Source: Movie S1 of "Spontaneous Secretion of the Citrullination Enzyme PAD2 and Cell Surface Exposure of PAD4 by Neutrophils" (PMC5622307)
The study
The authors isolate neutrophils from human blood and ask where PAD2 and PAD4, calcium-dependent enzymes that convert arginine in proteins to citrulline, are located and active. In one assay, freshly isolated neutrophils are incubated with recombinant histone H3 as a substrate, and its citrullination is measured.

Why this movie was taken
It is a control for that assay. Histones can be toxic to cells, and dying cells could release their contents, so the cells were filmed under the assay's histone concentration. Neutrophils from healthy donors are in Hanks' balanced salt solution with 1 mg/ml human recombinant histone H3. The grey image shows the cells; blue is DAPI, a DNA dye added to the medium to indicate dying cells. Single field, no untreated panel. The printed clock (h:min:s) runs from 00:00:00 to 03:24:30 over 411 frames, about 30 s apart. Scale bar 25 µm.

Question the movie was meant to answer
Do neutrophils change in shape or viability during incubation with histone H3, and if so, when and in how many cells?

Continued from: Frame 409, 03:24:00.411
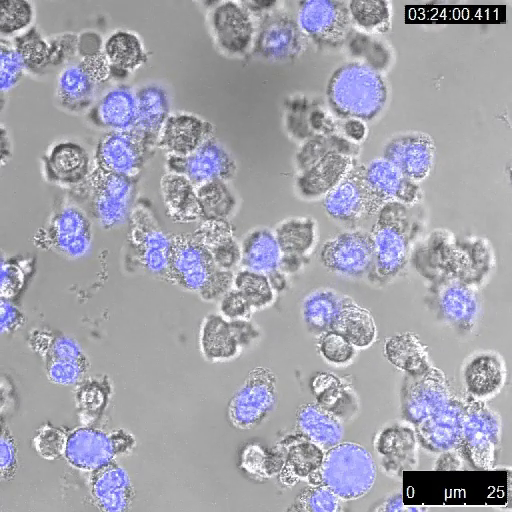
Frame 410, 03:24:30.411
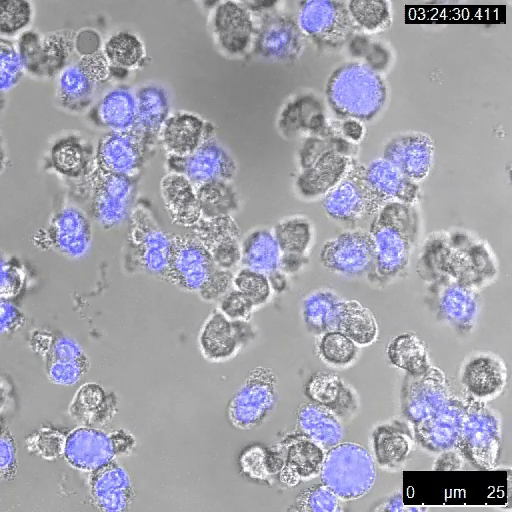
The surviving neutrophils still reshape within this last 30 s, so some cortex remains contractile after more than three hours. The unstained cell left of the lower-right dead cluster gives the clearest case: its pale lobe lay below the granular body at 03:24:00, but now a broad, angular crescent lies above it. Near lower left, a ragged unstained cell becomes rounder and raises a smooth lobe, and the cell pressed against the swollen dead nucleus there gains a pale lobe on its free side. These changes suit continued blebbing, probably pressure-driven and pulled back by actomyosin, although actin-driven ruffles could also move a lobe this fast. Focus also shifts, but would not move a lobe to the opposite side.

No further nucleus stains; about half the cells still exclude DAPI, and stained DNA stays within remnants. Vigorous remodelling thus shows that a cell is alive, not healthy: several of the most active cells earlier in the incubation are now among the permeable remnants.

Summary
Resting neutrophils are round because an actomyosin cortex resists internal pressure, and their plasma membrane excludes DAPI. During this incubation both properties fail, the cortex usually visibly first. At 00:00 nearly all of the 65–70 cells are round and DAPI-negative. Two of three already swollen cells stain by 4 min. A small group ruptures by 38 min (8–9 positive cells), followed by few further losses until 01:31 (about 11). In two early deaths a bleb swells for 1.5 to 2 min without retracting, bursts, and DAPI enters within 30 s, which suggests osmotic rupture.

Meanwhile reversible lobes spread from a few cells to about half by 01:31, and to the last of a smooth trio by about 02:55. Lobes of clear cytoplasm form, retract and reappear elsewhere, often within a minute, so these cells are alive. Many later turn pale and granular, then stain: about 15 by 02:05, 27 by 02:36:30 and 33–35 by the end.

Histone-driven calcium entry could explain both changes, but energy loss or ageing in buffer is also possible. No cell clearly crawls or releases an extracellular trap.

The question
Yes, both shape and viability change. Isolated surface changes appear by 4 min and clear lobes by about 8 to 12 min; roughly a quarter of cells are misshapen by 01:04, half or more by 01:31, and nearly all by the end. Visible DAPI positivity rises from none at 00:00 to about 12% at 38:00, 16% at 01:31, 40% at 02:36:30 and half at 03:24:30.

The movie answers when and how many clearly, though overlap, drift and edge cells make the counts approximate. It answers only partly whether histone matters, because one field without an untreated panel cannot separate histone from isolation damage, buffer or illumination. Histone H4 at 40 µg/ml permeabilised almost 80% of neutrophils within 20 min in other work (PMC7461478), so H3 is at most a slow toxin here. Short assays would contain mostly intact cells; long ones risk enzyme leakage.

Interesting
1. DNA spreads long after rupture, but only in some cells. In the lower swollen cell its area doubles from about 75 to 157 µm² between 01:51 and 02:53 and fills the outline; the upper one and a lower-left cell follow by 03:24:30, while a right-cluster cell dead since 18:00 stays near 55–65 µm². Delayed decondensation without release is likely; PAD4, calpain or other proteases (citrullination licenses calpain in PMC6817590) or osmotic swelling could drive it. Test with citrullinated-histone staining, PAD4 and protease inhibitors, and calcium chelation.

2. Lobes recur at new sites, and smooth neighbours start hours apart. Reversible cortical activity is certain; pressure-driven blebs are likely, but actin-driven ruffles are not excluded, and uneven calcium loading is a guess. Test with a calcium indicator, membrane and actin labels, and myosin, ROCK or Arp2/3 inhibitors, with and without histone.

3. The transparent sphere at upper left is neither a neutrophil bleb nor a vesicle. It can be followed back to a small dark body that becomes crenated at 00:52 to 00:55, a smooth sphere 4 to 5 µm wide by about 01:20, and nearly transparent by 01:48:30, while another dark body nearby stays dark. This is probably a red cell going through echinocyte and spherocyte stages, as with other membrane insults (PMC2920911), to a haemolysed ghost. Histone may injure red cells too, but this is one cell. Test by labelling glycophorin A and measuring haemolysis with and without histone.

